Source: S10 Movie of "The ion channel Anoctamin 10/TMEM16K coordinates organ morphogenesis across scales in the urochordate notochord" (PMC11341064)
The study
The authors use notochord-specific CRISPR/Cas9, drugs and live imaging in Ciona embryos to ask whether Ano10 has a role in forming the notochord, a tubular organ of 40 cells. Anoctamins such as Ano10 can act as calcium-activated chloride channels or as lipid scramblases.

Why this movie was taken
It is part of a drug test run alongside the gene knockout. The embryo was incubated in NS3728 (100 µm as written in the caption), one of three blockers of calcium-activated chloride channels used, applied just before the expected onset of lumen initiation. DMSO-treated embryos are the control, not shown here. hCD4-GFP (green) marks the plasma membrane of notochord cells; Caveolin 1-mCherry (magenta) is a marker for their apical/luminal region. Transgenes were introduced by electroporation. Single panel, confocal time lapse, 10 frames; the printed clock runs from 00:00:00 to 09:00:00, apparently hours:minutes:seconds. No scale bar is visible.

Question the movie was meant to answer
How do the notochord cells and their apical/luminal regions behave over the period of tubulogenesis when the blocker is present?

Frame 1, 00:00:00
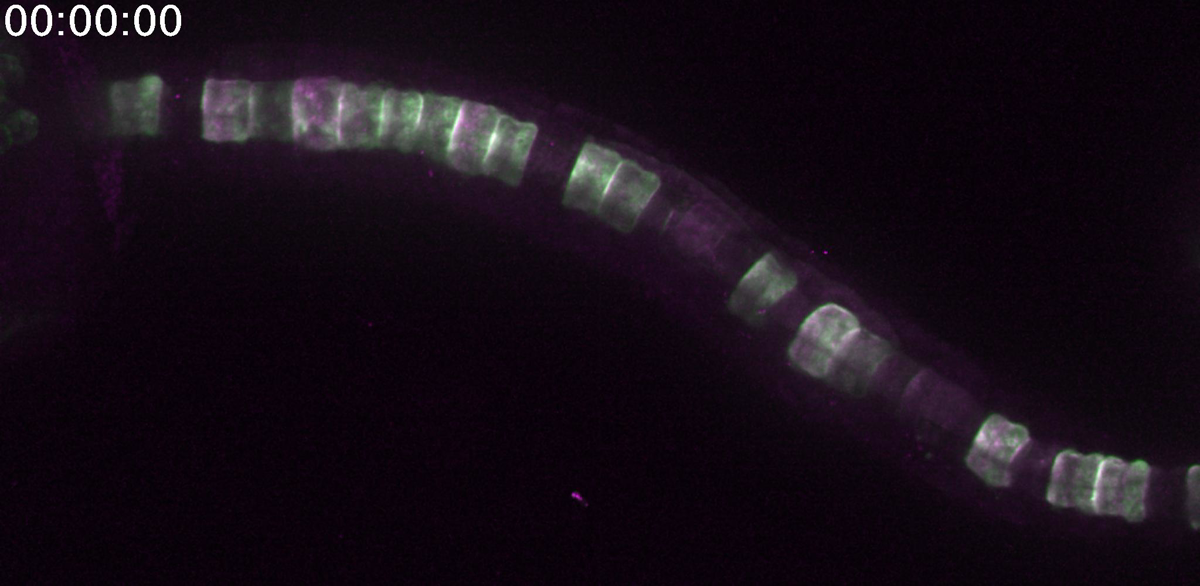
The notochord is at the stage just before tubulogenesis: a single file of drum-shaped cells stacked like coins along the tail, with no lumen visible yet. Neighbouring cells meet across broad, nearly flat transverse faces, where hCD4-GFP is bright, partly because two membranes lie together there. Caveolin 1-mCherry is spread through the cell bodies and along membranes, not gathered into a spot at the centre of these faces, so I see no clear apical domain. The gaps in the row are probably unlabelled or weakly labelled cells, since electroporated transgenes are inherited mosaically; faint outlines in some gaps support this. The trunk appears to lie at the left end.

In normal *Ciona* embryos, each pair of neighbours builds an apical domain in the middle of their shared face, and fluid collects there as a lens-shaped extracellular pocket. The pockets enlarge, the cells crawl along the sheath and flatten, and the pockets merge into one continuous tube that stiffens the tail.

Ion transport, including chloride movement, could draw water into those pockets, and calcium-activated channels could also influence cell signalling or shape. NS3728 tests whether blocking such channels stops lumens from opening, growing or joining, though a drug alone cannot single out Ano10.

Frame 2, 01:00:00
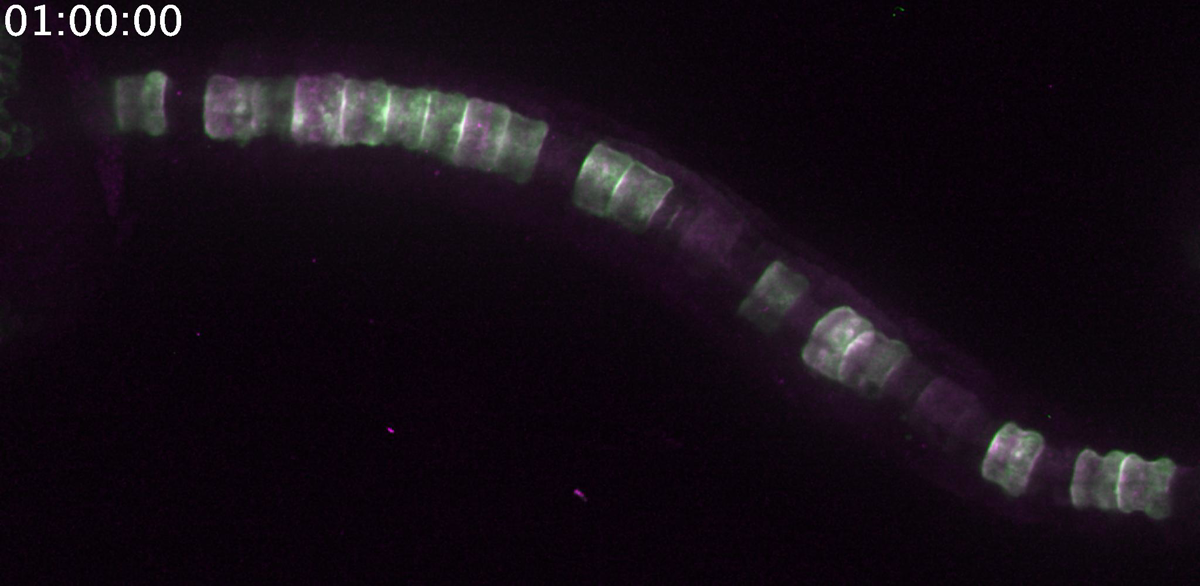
Over this first hour the notochord lengthens slightly, but no lumen has opened. The labelled cells keep their order, and each is a little longer along the tail axis. As a result the row stretches by only a few percent, and the tailmost cell at the edge has moved out of view.

Several tailward cells now have clearer waists: their lateral (basal) surfaces dip inward at mid-cell and flare where they meet their neighbours. In *Ciona*, an equatorial actomyosin ring at the basal cortex is known to squeeze notochord cells into longer, thinner drums before tubulogenesis. That is probably what shapes these cells, though myosin is not labelled here.

The transverse faces remain closed, with no lens-shaped pocket parting the hCD4-GFP-marked membranes. Caveolin 1-mCherry is still mostly diffuse, with a few bright patches inside cells rather than focused at face centres. Elongation is therefore continuing in NS3728, and it is too early to call the missing lumens a block.

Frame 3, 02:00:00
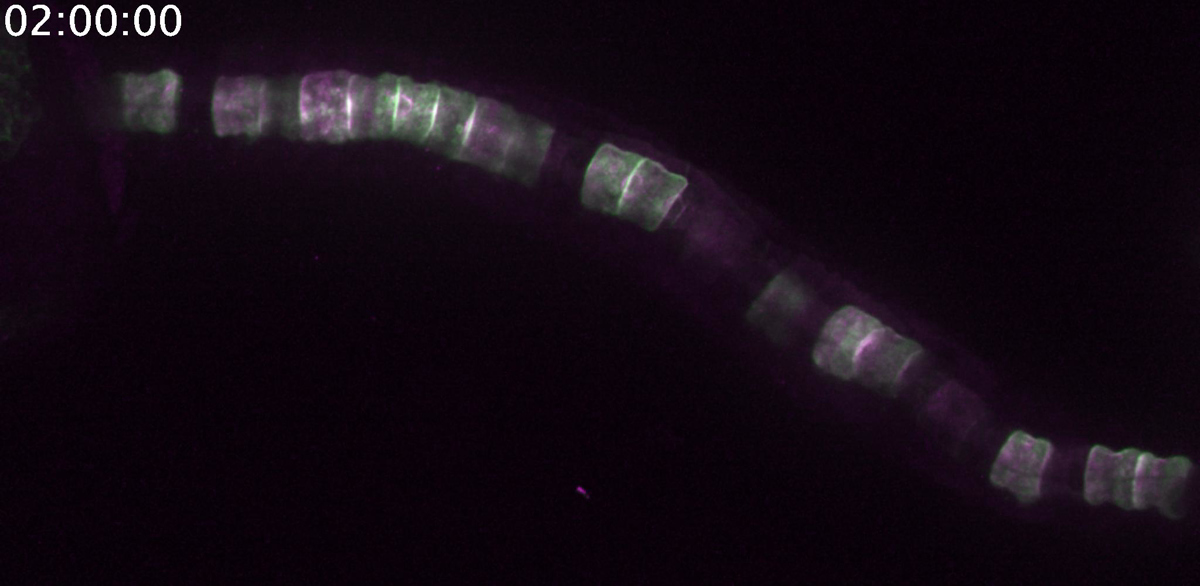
The notochord cells are starting to mark out apical territory, and the first tiny pockets are probably appearing. In the middle pair, Caveolin 1-mCherry now traces a small ring at the centre of the shared transverse face, bowing to both sides of the hCD4-GFP-bright contact, and a shallow arc lies just inside the pair's tailward face. In the trunkward run, a faint Caveolin 1 arc sits against one contact. In the tailward pair, Caveolin 1 stands out along the middle and one side of the shared face, where hCD4-GFP dominated an hour ago, but that face is still a single closed line.

A central ring within a contact is what two apical membranes would make on parting around a little fluid, although apical vesicles gathered at the contact could look similar at this size. Other faces remain closed and Caveolin 1 is still spread through the cell bodies, so the contacts are not in step.

The row has lengthened by only about 1%, less than in the previous hour, while the tailward cells keep their waists. The cells are therefore holding their drum shape and contacts in NS3728 as apical polarisation begins.

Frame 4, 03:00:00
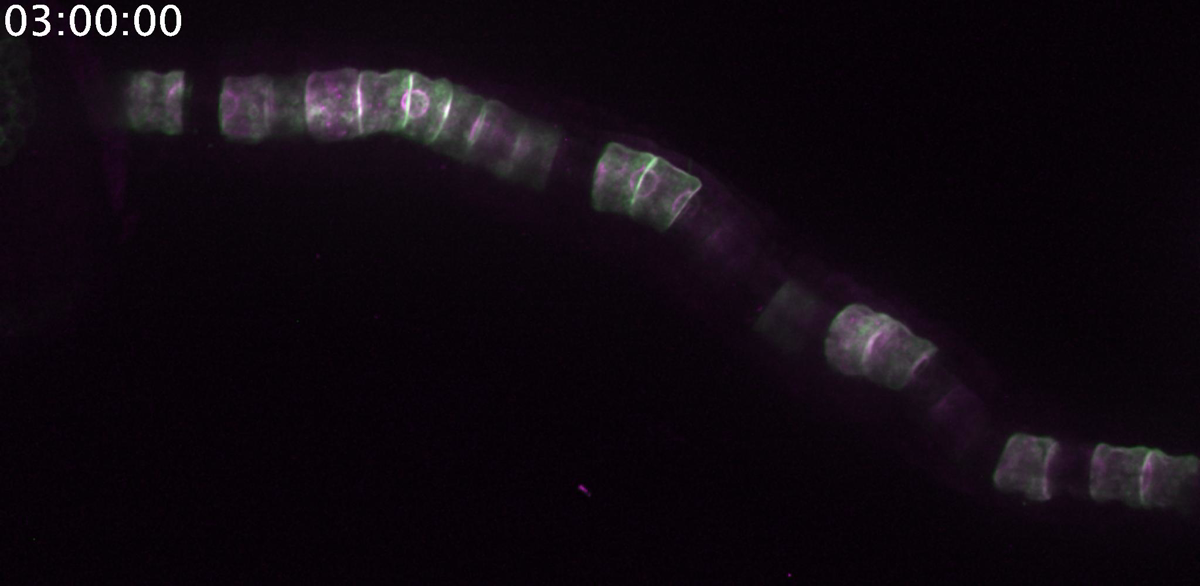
The first lumens are probably opening, at different stages along the row, despite NS3728. In the middle pair, the small Caveolin 1-mCherry ring has grown into arcs that bow to both sides of the shared face, larger on the tailward side, and a second Caveolin 1-edged lens has parted from the same pair's tailward face. In the trunkward run, one contact now carries a round compartment about half the cell's height, and another nearby has become a narrow spindle.

Arcs on both sides of a contact are what two apical membranes would show as they separate around fluid, and favour an extracellular pocket over a vacuole or nuclear envelope in one cell. The hCD4-GFP line running straight through can be the still-attached rim of the contact above or below the pocket, if the image blends several depths. The trunkward run's round compartment lies mostly within its tailward cell, so that one is less certain.

The tailward pair keeps its Caveolin 1-rich face, strengthening the case for apical polarisation. The row itself has barely lengthened, and no pockets have joined.

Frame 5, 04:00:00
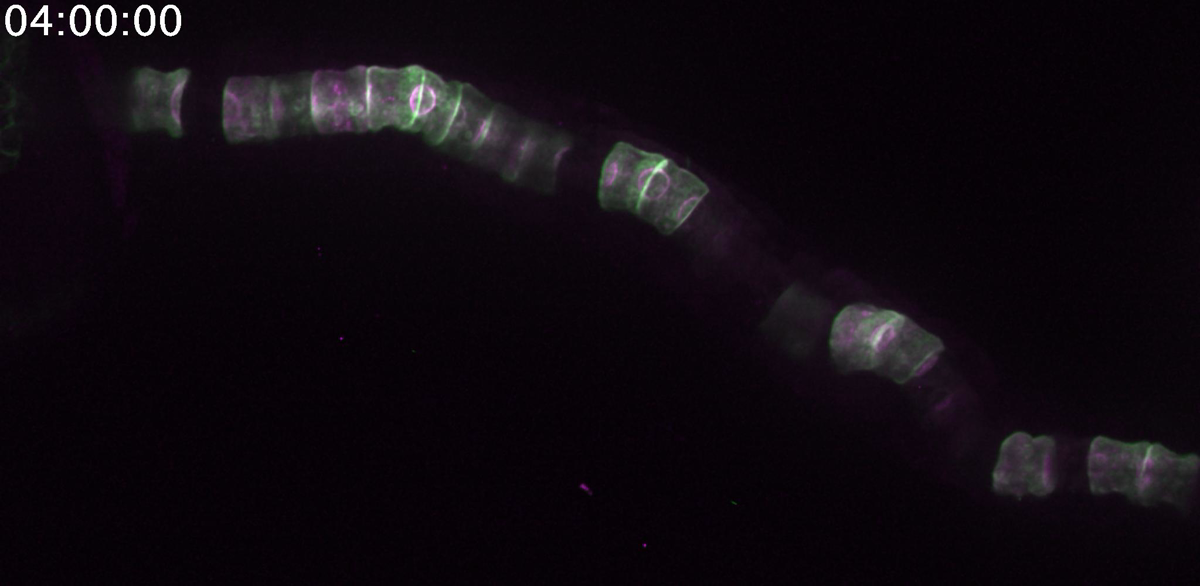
The notochord cells are now forming extracellular lumens at several contacts, probably, so NS3728 has not stopped lumen initiation in this embryo. In the middle pair, two Caveolin 1-mCherry arcs now bulge clearly from the shared face, one into each cell, with the hCD4-GFP line between them as the attached rim. The round compartment in the trunkward run, previously mostly in one cell, also straddles its contact. Both favour pockets shared by two cells.

Other faces follow. The tailward pair's Caveolin 1-rich face has parted into a small lens, with a second Caveolin 1 lens at that pair's tailward face. The middle pair's trunkward face carries an oval Caveolin 1 patch, and the trunkmost cell's tailward face has become concave, probably around a pocket shared with an unlabelled neighbour.

The rounded pockets are better outlined but only slightly wider, and the spindle in the trunkward run remains narrow. Apical membrane is thus being organised faster than the pockets expand. None have joined, and the row has hardly lengthened.

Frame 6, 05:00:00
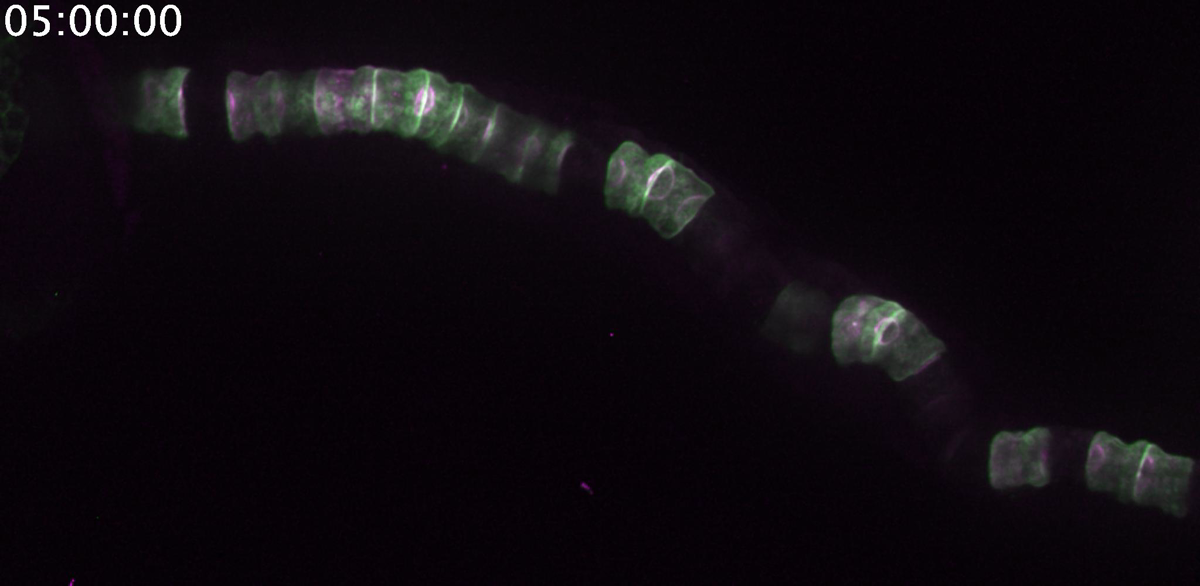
The notochord's pockets are behaving unevenly in NS3728, with some swelling while others narrow. In the tailward pair, the small lens has become a rounder, wider compartment with a dark interior, ringed by Caveolin 1-mCherry and hCD4-GFP, as expected if fluid is entering between apical membranes. The dome at the middle pair's tailward face has deepened too.

The middle pair's main pocket has changed shape. Its trunkward arc has drawn back onto the contact, leaving a dark-centred pocket that bulges only into the tailward cell. One partner's apical surface may have stiffened or been pushed across by pressure, but a roll of the tail could also hide the second arc.

In the trunkward run, the round compartment has narrowed and the spindle beside it is now nearly a line. The trunkmost cell's concave face has also flattened. These pockets may be losing fluid or failing to hold it, or may have been rotated or moved out of focus.

No pockets have joined. The row is no longer lengthening, and its tailward half is about 3% shorter than at 02:00.

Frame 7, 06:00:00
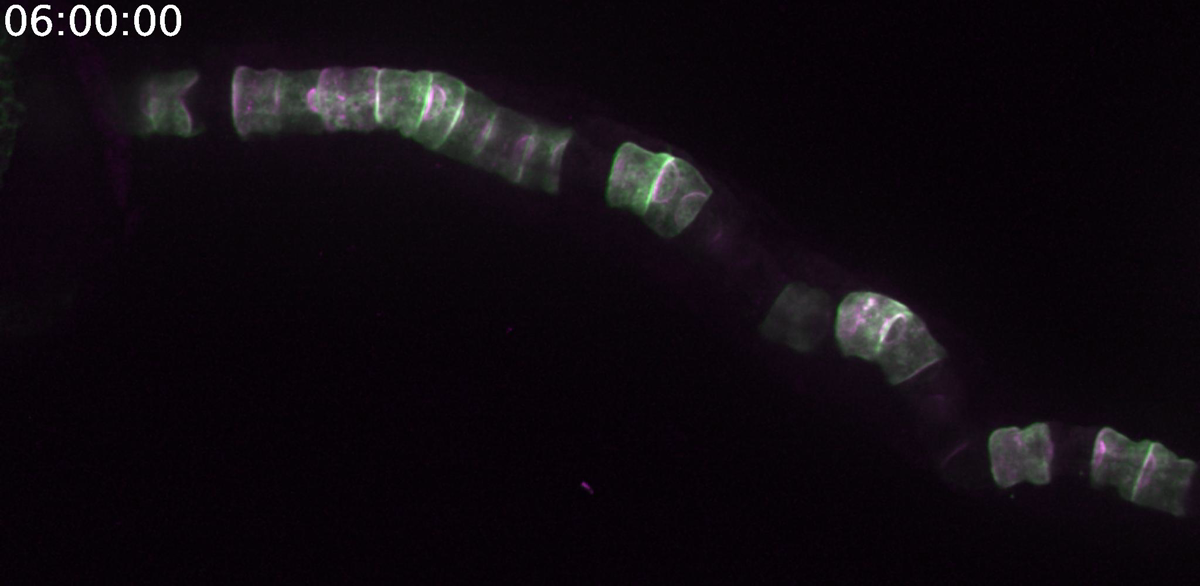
The notochord cells are keeping their pockets and adding apical surface at several contacts, but each pocket remains confined to its own contact in NS3728. In the middle pair, the Caveolin 1-mCherry-lined pocket at the tailward face has grown into a broad dome, probably shared with an unlabelled neighbour, and the central pocket is taller along its contact, as a half-lens bulging into the tailward cell. The tailward pair's pocket has also lengthened along its contact rather than swelling into a rounder shape.

In the trunkward run, a round Caveolin 1-rich bulge now projects trunkward from the brightest Caveolin 1 cell into its weakly labelled neighbour. It could be a lumen indenting the neighbour or apical cortex pushed out of the bright cell. The trunkmost cell's face is deeply concave again, and a Caveolin 1-edged arc has reappeared in the run. Last hour's narrowing there was therefore more likely a change of view than lasting fluid loss.

The tailward pair's trunkward cell has smoothed its waist and holds brighter Caveolin 1 patches, perhaps apical cargo not yet delivered. No pockets have joined, and the row has not lengthened.

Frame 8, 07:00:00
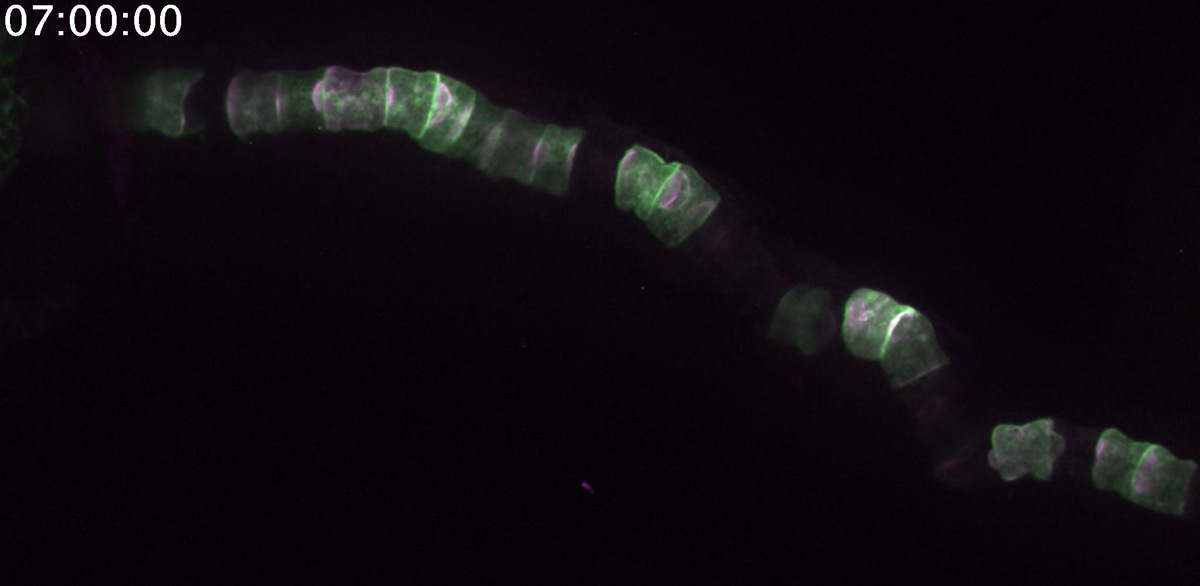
The notochord cells are beginning to bulge through their transverse faces, while their pockets stay separate in NS3728. The isolated cell near the tail, now more deeply waisted, pushes rounded Caveolin 1-mCherry-rich bulges from both transverse faces into unlabelled neighbours, perhaps because its waist contracts and its apical cortex gives way. The dim cell ahead of the tailward pair shows a fainter bulge.

In the middle pair, two nested domes now lie on the tailward side of the contact: an inner, Caveolin 1-bright one and a fainter outer one. A likely reading is that the trunkward cell's apical surface protrudes across the contact into its partner's hollow, leaving a crescent of lumen between them. The dome at this pair's tailward face is shallower and less sharply edged.

Elsewhere, the tailward pair's pocket has narrowed to a bright band, through fluid loss or a changed view. The tailmost pair's contact and one in the trunkward run gain fuller half-domes, and a Caveolin 1 patch marks a younger domain in the run. The row has not lengthened, and its tailward half is about 6% shorter than at 02:00.

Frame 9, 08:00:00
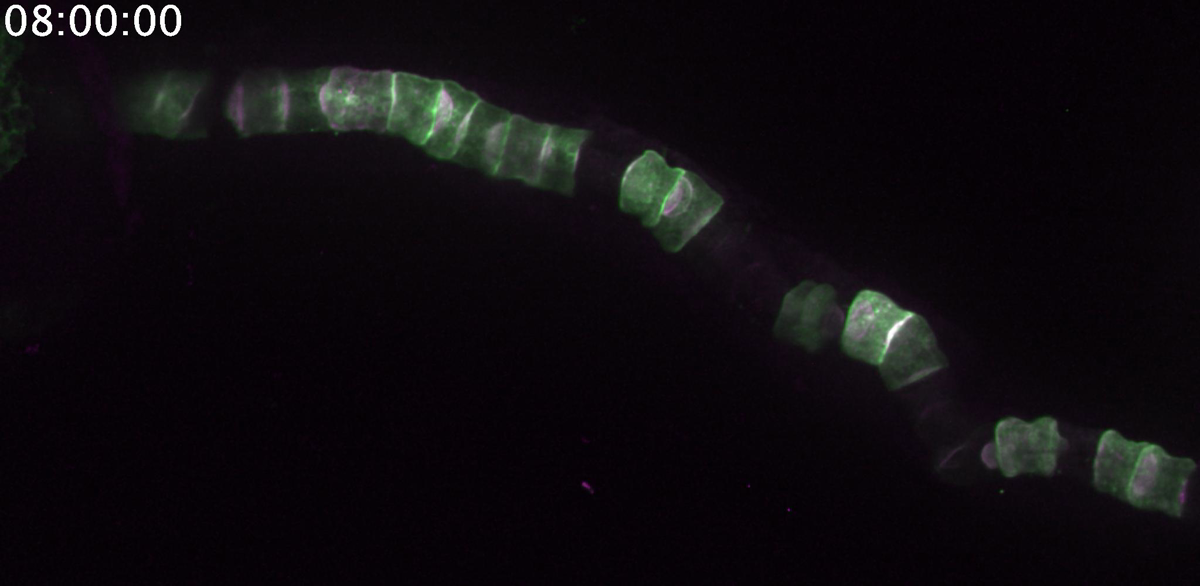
The notochord cells keep separate apical domains at nearly every labelled contact in NS3728, but these are not becoming one tube. In the trunkward run, the weaker-labelled cells have come into clearer view, revealing Caveolin 1-mCherry-rich lenses or half-domes at several successive contacts. One broad dome lies on the trunkward side of its contact, so the lopsided domains do not share one direction.

The middle pair keeps its nested domes at the shared face, but the dome at its tailward face has collapsed to a flat band, while its trunkward face, indented at 05:00, now bows outward. Pockets can thus be lost as well as held, although rotation of the cells may contribute.

The isolated cell's trunkward bulge has enlarged into a round, Caveolin 1-rich knob, and the fainter one on the dim cell ahead of the tailward pair persists. Because these project into apparently unlabelled neighbours, they are probably labelled apical cortex ballooning outward, although marker released into a pocket could look similar. The tailmost pair's domain is broader and filled with marker.

No pockets have joined, and the tailward half of the row continues to shorten slightly.

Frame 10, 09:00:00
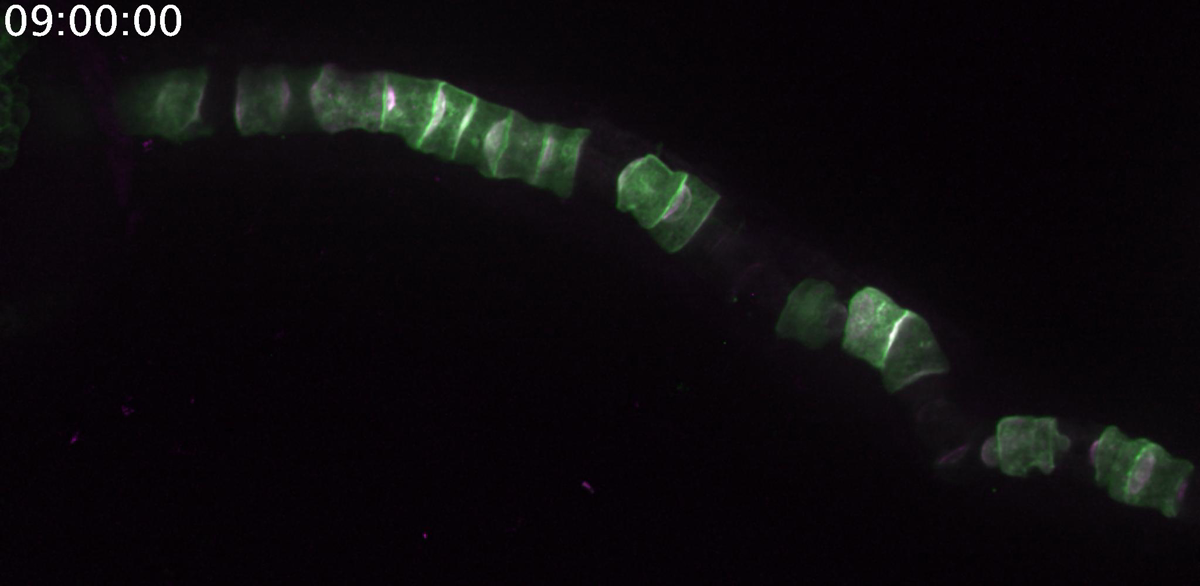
The notochord ends the movie as a row of separate apical domains, not a tube. In the trunkward run, a contact that was a straight hCD4-GFP line an hour ago now carries a small, intense Caveolin 1-mCherry half-dome, probably a young apical domain, though a shifted view could have exposed it. Five successive contacts now bear such domains, and the broad trunkward-facing dome is better defined while the one two contacts ahead of it has narrowed. The tailmost pair has a clear oval domain.

Most domes look filled with marker rather than dark. The isolated cell's knobs persist, the middle pair's trunkward face bows strongly outward under a Caveolin 1 cap, and its central nested domes have narrowed. Together these suggest that apical surfaces are bulging into spaces that fluid would normally hold open.

The cells remain drum- or wedge-shaped, without the flattening and bidirectional crawling that normally connect pockets (PMC7661463), and the tailward half of the row is about 9% shorter than at 02:00. NS3728 therefore appears compatible with apical polarisation but not with lumen expansion and connection here. Because it also inhibits swelling-activated chloride currents in human cells (PMC7736618), this embryo cannot identify Ano10 as the target.

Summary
Notochord cells normally build apical domains on the faces they share, fill the space between with fluid, then change shape and move until the pockets join into a stiffening tube. In NS3728 this row of drum-shaped cells lengthened by about 3% from 00:00 to 02:00, then stopped; its tailward half shortened by about 9% from 02:00 to 09:00, unless the tail tilted or its bends hide some length. Caveolin 1-mCherry began diffuse and traced the first small ring at 02:00. From 03:00 to 04:00, arcs bowed into both cells of the middle pair, and by 05:00 compartments with dark interiors were present, consistent with fluid. The pockets then diverged: the middle pair's tailward dome grew until 06:00 and was flat by 08:00, the tailward pair's pocket narrowed to a band by 07:00, and new domains appeared in the trunkward run and tailmost pair. From 07:00, Caveolin 1-rich knobs projected from an isolated labelled cell. No neighbouring domains joined, and the cells stayed drum- or wedge-shaped.

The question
The movie answers this well for one embryo. With NS3728 present, the cells stay in file, polarise Caveolin 1 to contacts and open small lumens (02:00 to 05:00), but the resulting pockets stay small, often lopsided and separate through 09:00, and some close again. In the paper's DMSO embryo (S7 movie), pockets are present by about 03:00, cells send protrusions along the sheath by 04:00, spread and crawl by 05:00, and line long open stretches of lumen by 07:00 to 08:00. None of that later behaviour appears here, which supports a drug effect after lumen initiation, although the two embryos may not be exactly matched in stage. The T16A-inhibitor embryo (S8 movie) likewise keeps separate pockets at 09:00. Limits are one NS3728 embryo, mosaic label, and images that probably blend several depths. A delay beyond nine hours is also possible. NS3728 can affect other chloride channels, so Ano10's role needs the knockout; the Ano10 CRISPR embryo (S2 movie) also shows small, separate domains at 08:00.

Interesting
1. The isolated cell near the tail bulges through both transverse faces (07:00 to 09:00), and the bulges are rich in Caveolin 1 with less hCD4-GFP. Apical cortex may be weak and pushed outward by cell pressure, into space a lumen would otherwise occupy. The bulges are clear; the cause is a guess. Imaging F-actin and myosin, with all cells labelled, would test it.

2. The middle pair's pocket goes from arcs in both cells (04:00) to a one-sided pocket (05:00) to two nested domes on the tailward side (07:00 to 09:00). Probably the trunkward cell's apical surface pushes across into its partner's hollow, leaving a crescent of lumen, which would also explain why a pocket with a dark interior later looks filled. I am fairly sure of the nested outlines, less sure of the reading. Labelling the partners differently, with an extracellular dye and optical stacks, would settle it.

3. Pockets close as well as open: the middle pair's tailward dome disappears between 06:00 and 08:00 while its trunkward face turns from indented to bowed outward. Fluid may leak or be resorbed when ion-driven filling is weak, although rotation is not excluded. Measuring lumen volume in full stacks, before and after drug washout, would show whether expansion can resume.

